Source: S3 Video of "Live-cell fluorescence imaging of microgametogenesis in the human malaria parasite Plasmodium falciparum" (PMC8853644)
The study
The authors develop a live widefield imaging workflow to follow male gametocytes of P. falciparum (strain NF54, inside human red blood cells) as they turn into male gametes, and use it to examine inhibitors.

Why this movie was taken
It is part of the basic description of the early stages, with no inhibitor named. Mature gametocytes were activated at room temperature in xanthurenic-acid medium. SiR-tubulin (magenta) labels microtubules, WGA-488 (green) the red blood cell membrane, including neighbouring cells, and Vybrant DyeCycle Violet (blue) DNA. The large view is a sectioned 3D rendering in a box, with XYZ axes at lower left; the viewing angle changes, so apparent turning may be the camera. The inset "MIP" is the 2D maximum intensity projection and may be mirrored relative to the 3D view. Stacks had 0.2 µm z-steps. Fluorescence was generally taken in short bursts separated by brightfield, so time may jump. No clock or scale bar is visible in the frames checked.

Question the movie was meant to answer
How do the parasite's microtubules and DNA, and the red blood cell membrane around it, behave in the minutes after activation?

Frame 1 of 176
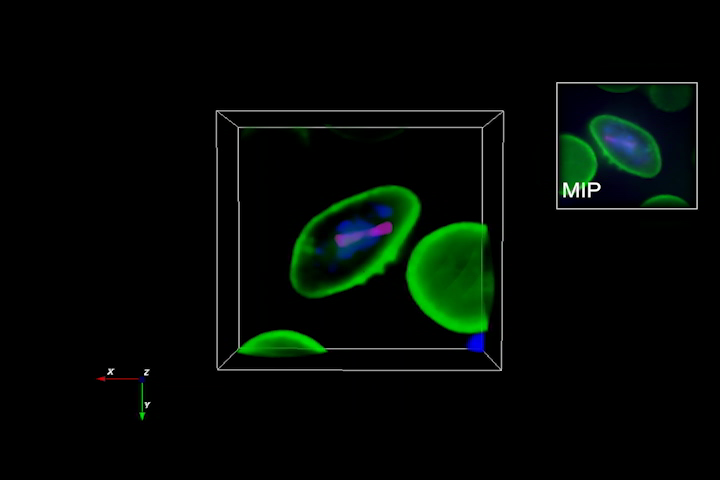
A male gametocyte of *P. falciparum* is being filmed inside its red blood cell as it begins turning into gametes. From other work, the drop in temperature and xanthurenic acid trigger cGMP and calcium signalling. Within roughly 10 to 20 minutes the parasite then replicates its genome three times, builds intranuclear spindles, assembles axonemes in the cytoplasm, rounds up and breaks out of its host cell to release up to eight flagellated gametes. A microtubule organising centre that spans the nuclear envelope is thought to couple spindle poles inside to basal bodies outside. The movie asks how tubulin, DNA and the host membrane change together early in this sequence.

The parasite is still enclosed: WGA outlines a continuous, elongated host membrane, so rounding up is incomplete and the membrane has not visibly opened. Its irregular flank may be slack membrane beside the parasite. SiR-tubulin is concentrated in one short bar, stronger toward its ends, crossing the main DNA mass. This fits an early spindle between two separated poles, although nascent axonemes alongside the nucleus could look similar at this resolution. No long axonemes encircle the cell. The smaller DNA-dye spots could be nuclear lobes, organellar DNA or off-target staining.

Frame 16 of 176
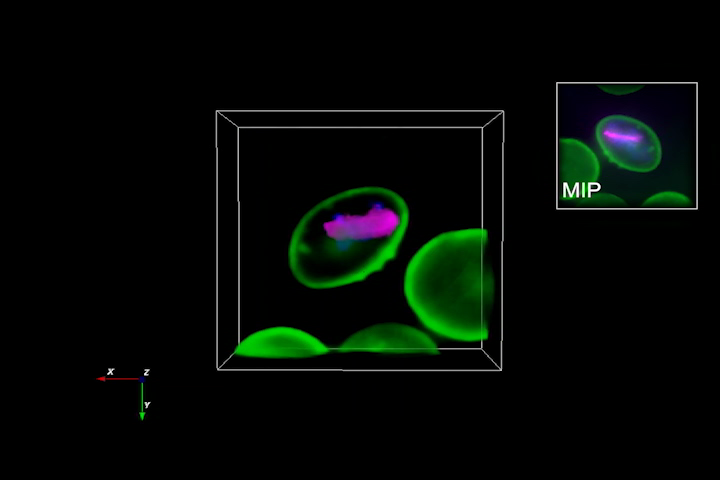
The gametocyte is building up polymerised tubulin and starting to round, and most of the visible change comes in one late step. At first it changes little: the tubulin bar stays almost the same length and the host cell's long-to-short ratio falls only slightly. After an apparent jump between imaging bursts, the bar is about twice as bright. SiR-tubulin fluoresces more when bound to microtubules, so this probably reports new polymer, though greater dye entry could add to it. In the projection the bar is still one narrow line of nearly the same length, so the bulk and extra reach of the 3D bar are mostly rendering glare.

In the projection the DNA haze still spans the bar from end to end. That fits a spindle gaining microtubules inside the nucleus before it elongates much. Axonemes are not needed to explain it, though short ones would be unresolved. DNA replication cannot be judged, since tubulin obscures much of the dye.

The host outline is shorter, rounder and less ruffled, its ratio having dropped from about 1.8 to 1.5. Its short axis widens as its long axis shrinks and its area holds, which favours real rounding over tilt. WGA remains continuous, so host membrane rupture is not evident.

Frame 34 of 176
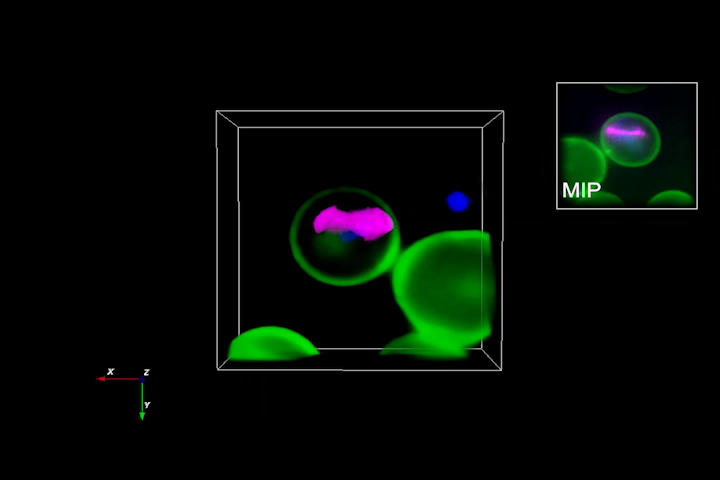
The gametocyte finishes rounding here, and the last part is abrupt. The host cell, already about halfway from elongated to round, stays oval with a ruffled flank at first, then within one step between bursts becomes nearly spherical and smooth. Its long-to-short ratio drops from about 1.4 to just under 1.2 at unchanged area, and the round shape persists in both the 3D view and the projection, so camera tilt is not the cause. In other work, rounding depends on PKG and calcium signalling and precedes egress; here the parasite is probably remodelling its pellicle and pushing the slack host membrane taut. Because time may jump, its true speed is unknown.

WGA becomes fainter in the sectioned view along the host membrane beside the tubulin. That side was already the weaker one before rounding, and the projection shows no local loss there, so this is probably sectioning rather than membrane thinning. No opening is evident.

The tubulin bar lengthens slightly and thickens at both ends in the 3D view. This fits a spindle with separating poles, with axonemes starting there possible but unresolved. DNA replication still cannot be judged; the DNA-positive body outside came from the field edge, not this cell.

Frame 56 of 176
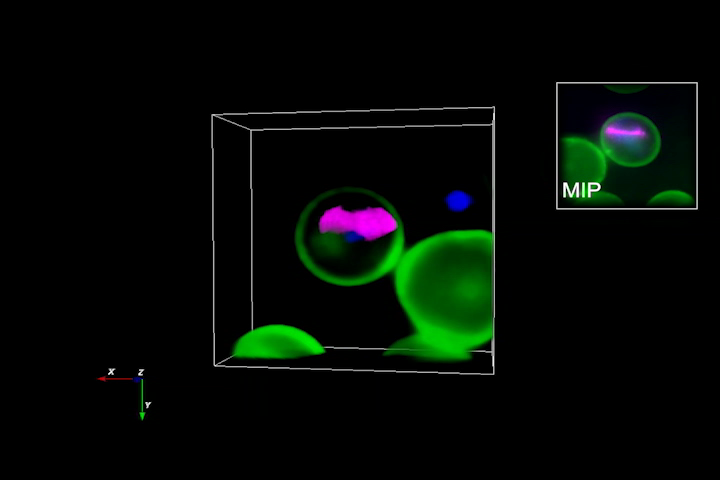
The gametocyte does not visibly change here. The projection stays the same while the 3D view begins to turn, so this is probably one recorded volume shown from a new angle. It therefore says nothing about whether the spindle, DNA or host membrane has paused.

The slight turn does give another look at the same state. The host cell keeps its round outline, and WGA still forms a closed ring. The ring's fainter stretch beside the tubulin remains in the sectioned view but has no counterpart in the projection, so it is probably a sectioning effect and not early membrane thinning. SiR-tubulin still marks one bar, broader at both ends, with a little DNA dye showing along its inner side. This remains compatible with a spindle spanning the nucleus, probably with DNA around it, although nascent axonemes lying alongside are not excluded. A wider change of angle would better show whether the bar is a rod, a sheet or several bundles.

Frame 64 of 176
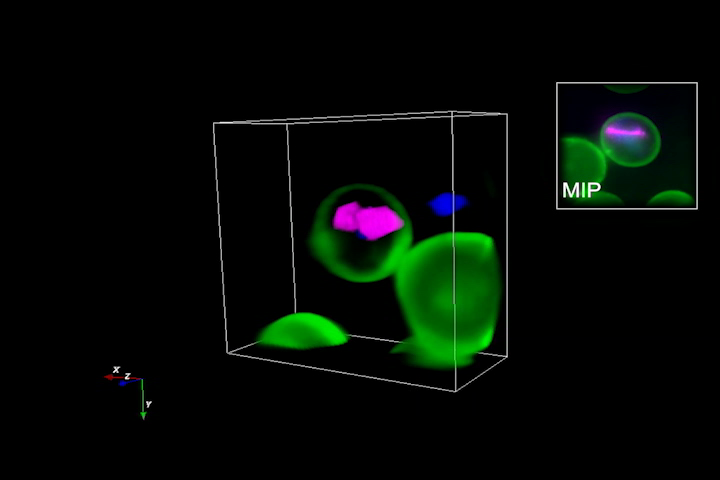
The gametocyte again shows no detectable change: the projection is identical, so the 3D view is probably still turning around one recorded volume. The narrowing of the tubulin bar and the shrinking visible DNA patch are therefore changes of viewpoint, not spindle shortening or DNA loss.

The turn does reveal some of the spatial arrangement. SiR-tubulin resolves into two broad lobes joined at a notch, one partly overlapping the other. This supports polymer concentrated toward two ends, as expected of a spindle with separated poles, possibly with nascent axonemes beginning there. Axial blur probably exaggerates the lobes' depth, so two separate bundles cannot be established. The DNA slips partly behind the tubulin, consistent with the two lying close together at different depths.

The diffuse WGA patch that seemed to lie inside the cell shifts to its rim, so it probably belongs to the host membrane's curved surface. The host membrane still shows no clear opening.

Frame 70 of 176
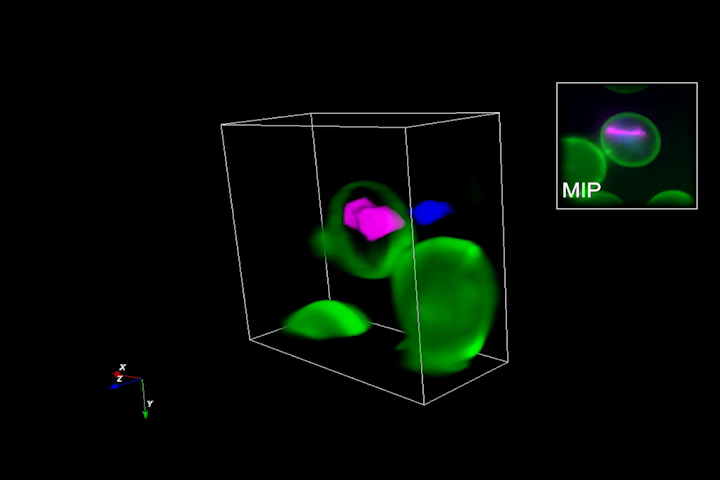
The gametocyte still shows no change of state: the projection is identical, so the viewpoint is turning around the same recorded volume. The disappearing DNA signal is hidden behind tubulin, and the host cell's narrower outline does not mean it has lost its round shape.

The new angle refines the earlier reading of the host membrane. The WGA patch now projects beyond the rim as a blunt knob. In the projection the matching haze sits at the middle of the host cell's outline, where the cap of a sphere would lie, so the knob is most likely that cap drawn out along the viewing depth by blur. A bulge or small vesicle exactly on that axis cannot be excluded. The dark centre is probably exposed by the sectioned rendering, so it is not evidence of rupture.

The tubulin lobes overlap more yet stay broad, suggesting signal extended in depth. Several bundles around a spindle, including nascent axonemes, could produce this, but so could axial blur, so spindle and axonemes remain unresolved.

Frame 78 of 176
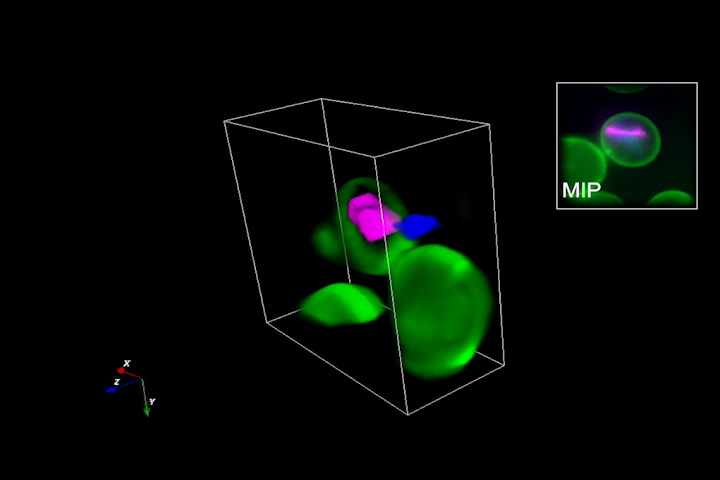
The gametocyte shows no change of state: the projection is identical, so the same recorded volume is still being viewed from a turning angle. The DNA-positive body outside now seems to touch the host cell's rim near one end of the tubulin, but this is overlap along the line of sight, not attachment or entry.

The new angle separates the WGA knob further from the host membrane, leaving a rounded body joined by a fainter waist. It looks like a bud, but its offset is along the optical axis and its haze stays centred on the host outline in the projection. That is what the blurred far cap of a spherical host cell would give once the section removes the wall between. It is not evidence of a vesicle or of egress.

A trace of DNA dye reappears in the notch between the two tubulin lobes. DNA lying close to the middle of the tubulin structure fits a spindle with separated poles, although superposition at different depths could look the same, and axonemes alongside remain possible.

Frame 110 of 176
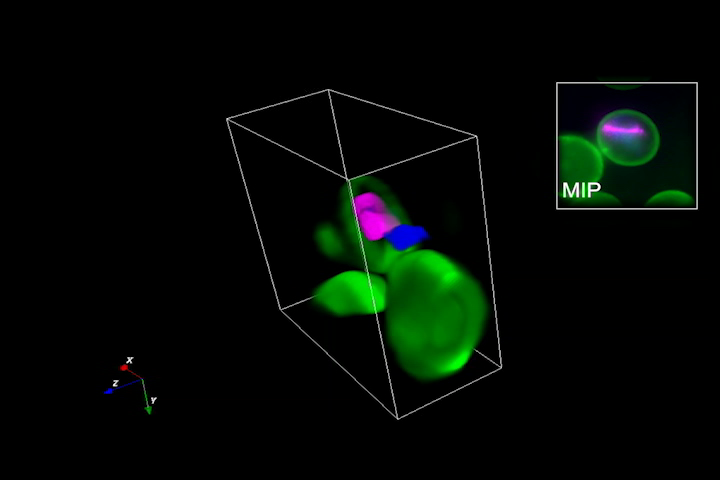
The gametocyte holds its rounded, pre-egress state through the first new projection since the view began turning. In it the tubulin bar and host cell look nearly the same, with the bar perhaps a few per cent longer, so the spindle, as this probably is, has not disassembled. The turn stops partway through this interval, and the 3D tubulin mass then slims. The WGA in that view does not change at all, so the slimming is probably a display setting for the tubulin signal and not microtubules packing together.

A faint trace of DNA dye now shows beside the slimmer tubulin, uncovered rather than newly made, so replication remains unjudged. Long axonemes are still not evident.

WGA still rings the cell in both views. The knob also remains, but since the 3D WGA is the same recorded volume, its persistence is no independent evidence for a real bud. The slight shift of the host cell in the projection is shared by its neighbour, so it is drift rather than parasite movement.

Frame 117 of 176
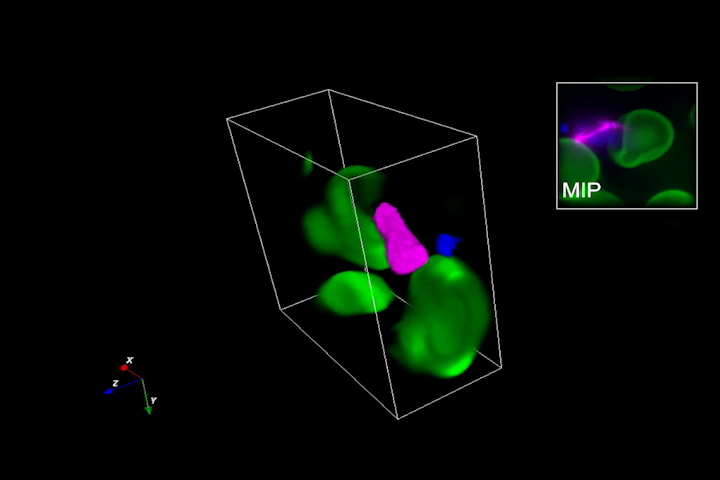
The male gametocyte now leaves its host cell, with its spindle elongating and axonemes probably beginning just beforehand. While the cell is still enclosed, both ends of the tubulin bar sprout short spurs and one end hooks over. This fits axonemes starting from basal bodies at the spindle poles, as in another recording of this study. In the next time point the bar tilts, is longer by roughly a fifth, and one end lies on the host membrane. Then the bar and a haze of DNA dye lie outside, leaving a dented, fold-edged WGA shell behind, with a thin tubulin strand trailing from the rear pole toward it. Any gap between time points hides the true speed.

The shell stays largely in one piece and its outline is interrupted on the side of exit, which favours a local opening over general breakdown. No WGA ring surrounds the emerged parasite, so it has probably shed the host membrane. In other work the vacuole membrane breaks first; in P. berghei the red cell then opens through a single pore, and a perforin-like protein is needed (PMC5824807). Pressure from the taut parasite may have helped expel it.

The bar survives, so the microtubule array outlasts egress; no free flagella are evident. The compact DNA body is the external one, so replication remains unjudged.

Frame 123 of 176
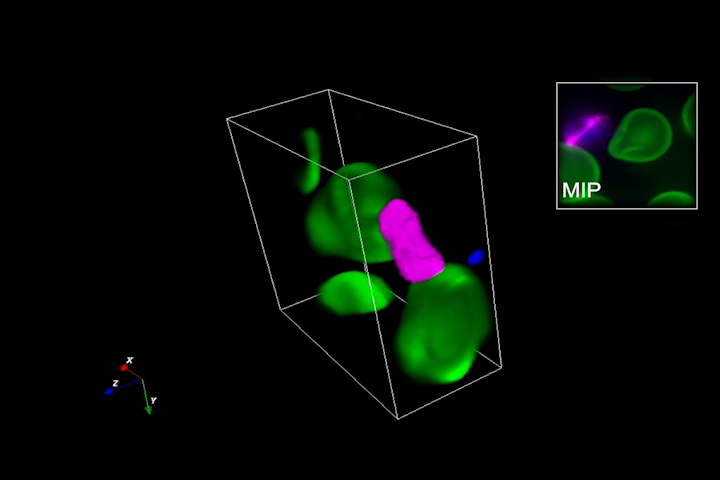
The parasite pulls clear of its old host cell, and the emptied host membrane relaxes. At first the egress state persists, with the parasite's DNA haze still against the shell's blurred near edge. In the next time point a dark gap separates them, and the dented WGA shell becomes a teardrop with a continuous rim. It then rounds slightly further, although a fold remains at its narrow end. This supports a local opening, since a widely broken membrane would not regain this shape. The edges may have drawn together elastically or resealed, but a small pore could be hidden.

The freed parasite still shows no WGA ring. Its tubulin bar keeps roughly the same length but tilts more steeply, as expected of a body no longer confined. The end nearer the shell is frayed, most likely because young axonemes are growing out at that spindle pole, though microtubules splaying from the bar could look similar. No beating flagella are evident. The DNA haze stays around the bar, without resolving replication. The outside DNA body drifts independently, supporting that it is not parasite nucleus.

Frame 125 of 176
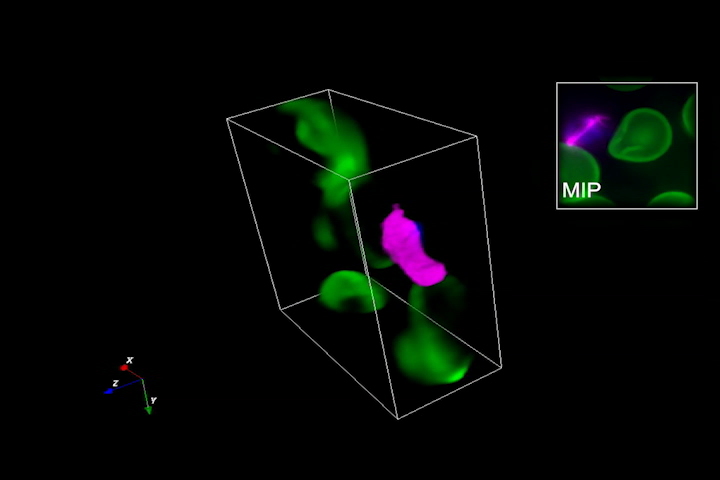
The freed parasite enters a new time point, probably after a pause between bursts, with its spindle still a single rod. The projection has not yet changed, but the 3D view has run one frame ahead of it at each recent step, so this is most likely a new recorded volume. WGA is lost or reshaped in the emptied host shell and in neighbouring red cells together. Uninfected cells would not break down at the same moment, so cells have moved relative to the section, and this is not evidence that the host membrane is disintegrating.

More of the parasite is exposed. SiR-tubulin looks slimmer and slightly bent, with a small narrow tip at the end nearer the shell, the same end that is frayed in the projection. This is probably a young axoneme or bundle of axonemes extending from that spindle pole, although the cut could trim a blurred lobe into this shape. DNA dye now shows along one side of that half, probably uncovered nuclear DNA lying against the microtubules rather than newly replicated DNA. No free flagellum is evident.

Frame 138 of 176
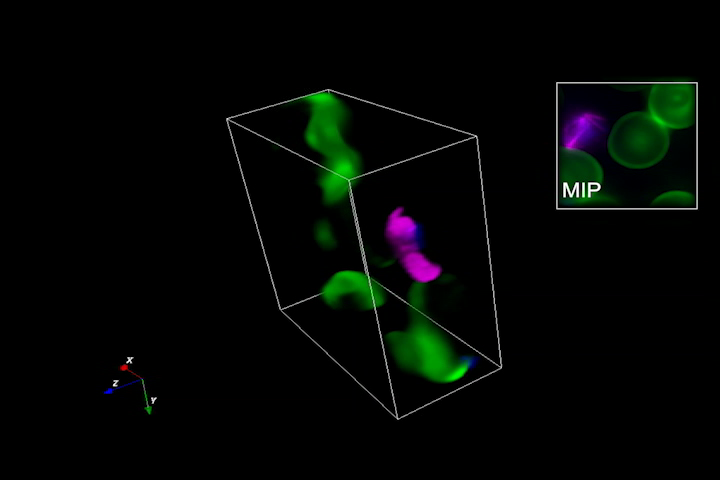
The freed parasite sends out axonemes from one spindle pole, while its abandoned host cell completes its recovery of shape. In the first new projection, the frayed end nearer the shell becomes a fan of several thin curved strands, while the rod and its bright opposite pole persist. The fan then holds steady. In another recording of this study, axonemes appear in the same way at the ends of the spindle, so this is probably axoneme outgrowth; splaying of spindle microtubules is less likely. No free or beating flagellum is evident.

SiR-tubulin drops abruptly in the 3D view, leaving two lobes with a faint middle. The projection shows no such fall, and its tubulin signal even rises slightly, so this is a display change and not spindle disassembly or bleaching. DNA dye shows more clearly beside the shell-side half, probably uncovered rather than newly replicated.

The teardrop shell becomes a smooth, nearly circular outline and loses its fold in one step, consistent with elastic recovery or resealing. WGA is weakest on the side facing the parasite, perhaps near the old exit. A neighbouring red cell now touches the shell.

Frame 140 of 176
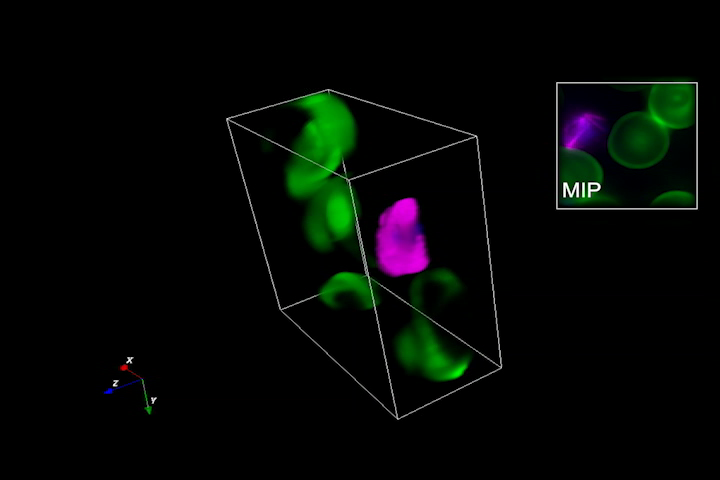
The freed parasite's microtubules spread from a rod with a fan into a broad array. SiR-tubulin now fills a wide wedge with a dimmer centre, where DNA dye shows faintly. The projection is unchanged, but the 3D view has led it by a frame at every recent step, so this is most likely a new recorded volume. WGA on the host shell and on uninfected red cells is reshaped in the same step, as it was at the last pause between bursts, so those cells have probably moved relative to the section.

Microtubules lying around or across the nucleus would look like this. Axonemes lengthening from the spindle poles and spreading around the nucleus are the likeliest cause, although rotation of the parasite or axial blur could widen the wedge. How much it widened cannot be measured, because the tubulin display also returned to a brighter setting. The small hook is no longer distinct within the wedge. No free flagellum is evident, and the partly covered DNA says nothing about replication.

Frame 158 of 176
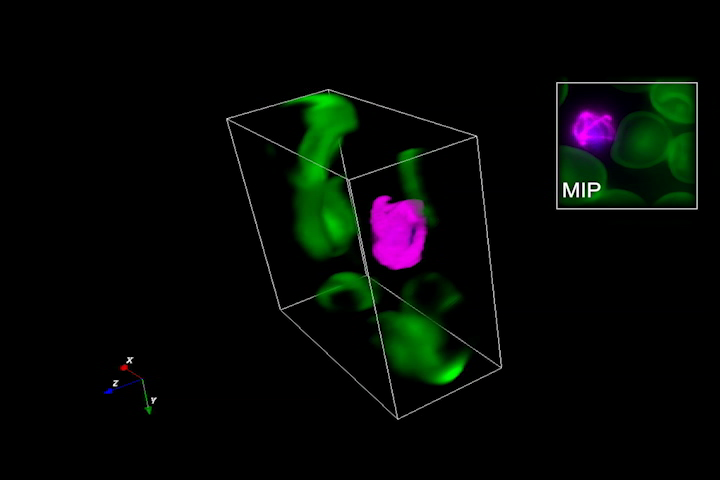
The freed parasite's microtubules now form a cage of bundles around its DNA, as expected of axonemes coiled in the cytoplasm before exflagellation. In the projection, the rod and fan first give way to a rounded basket with bright nodes. After a second step, SiR-tubulin is brighter and resolves into several curved, crossing strands around the DNA haze, and this pattern then stays almost fixed. A single spindle would not look like this. Total tubulin signal more than doubles across the two steps, while neighbouring membranes do not brighten, so axonemes have probably lengthened. Rotation could also reveal bundles previously seen edge-on, and better dye entry could add brightness. Release from the host is not required: in another recording of this study a similar array forms inside an unbroken host membrane. In P. berghei, axonemes coil around the nucleus as a band (PMC10719364).

No strand clearly projects from the body or beats, so gamete release is not evident. DNA surrounded by tubulin still cannot be quantified. The old host shell keeps a closed outline but becomes indented on the side facing the parasite, with a blunt corner beside the dent. The parasite now lies against that side, so it may be pressing on it. The WGA strip beside the parasite is probably a neighbouring red cell.

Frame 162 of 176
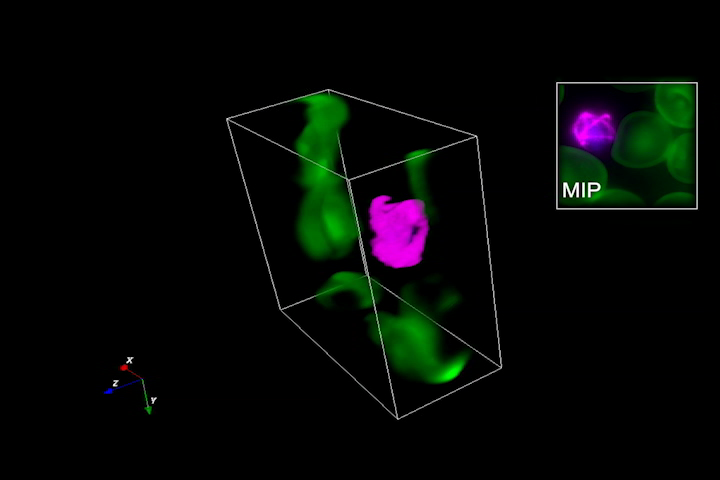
The freed parasite keeps its cage of microtubule bundles essentially unchanged. In the projection the crossing strands stay in the same places, and the small differences are no larger than between other closely spaced time points. That the cage persists supports several axonemes coiled around the nucleus rather than a chance view of one bundle. In the 3D view the slit exposing DNA dye becomes a wider, irregular gap and a notch deepens beside a hook at the edge of the tubulin mass. With the strands fixed in projection, these are minor shifts near the limit of the rendering, and there is no good evidence that axonemes slid or bent. This sampling could not show beating.

No free flagellum projects from the hook or elsewhere, so exflagellation is still not evident.

The emptied host membrane keeps its closed outline and its dent facing the parasite, with neighbouring red cells still touching its far side.

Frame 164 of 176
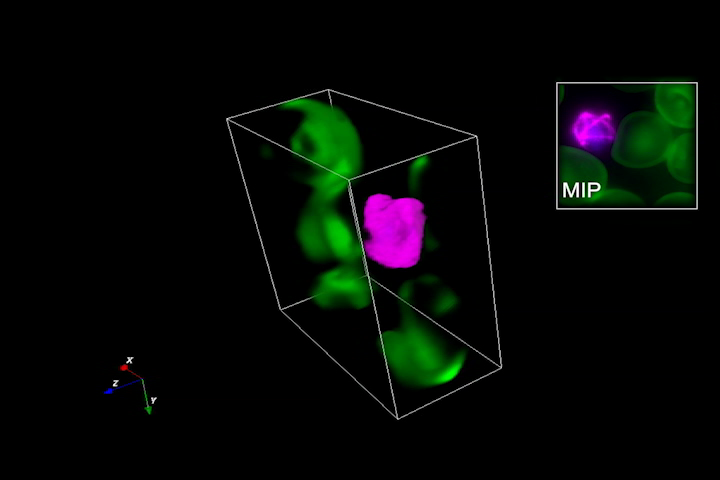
The freed parasite's microtubule cage appears somewhat larger after another likely pause between bursts. The projection is unchanged, but the 3D view has led it by one frame at every recent step, so this is most likely a new recorded volume. WGA on the host shell and neighbouring red cells is reshaped at once; those cells have moved relative to the section, and this is not membrane breakdown.

SiR-tubulin covers a rendered area about a seventh larger, closes the gap that exposed DNA dye and leaves only a slightly dimmer patch there, while a small notch opens on the opposite edge. Axonemes still lengthening around the nucleus would both enlarge the cage and fill its gaps, but brighter signal or a turn of the whole body could do much the same. The covered DNA is hidden, not lost.

The hook blunts as its notch fills in, so it was not clearly a distinct bundle. No flagellum projects, so exflagellation is still not evident.

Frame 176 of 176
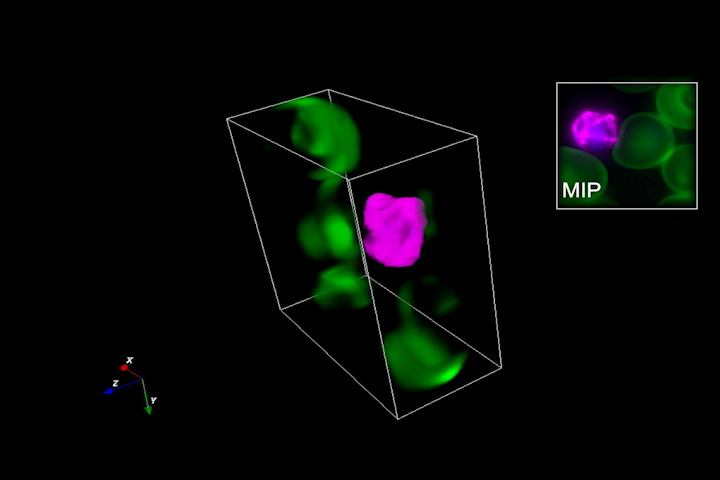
The freed parasite ends the movie with its microtubule bundles still coiled around its DNA and not released. When the projection updates, the cage is brighter and broader, with the strands crossing in nearly the same places, then it stays fixed to the end. Further axoneme growth would do this, but brighter signal also widens the apparent strands, so the amount of growth is uncertain. Beating is not shown. No flagellum projects, so the recording stops before visible exflagellation. The DNA haze stays within the cage, and whether the genome was replicated remains unjudged.

The emptied host membrane keeps a closed outline, still dented on the side where the parasite lies against it and with the same blunt corner. That persistence fits pressure from the parasite, or a stiff or incompletely sealed patch near the old exit, better than progressive breakdown. The WGA strip beside the parasite shrinks and shifts, fitting drift of a neighbouring red cell.

Overall, the movie shows tubulin accumulation, host-cell rounding, spindle elongation, egress through a probably local opening with axonemes probably starting at the spindle poles, then a multi-bundle array, probably coiled axonemes.

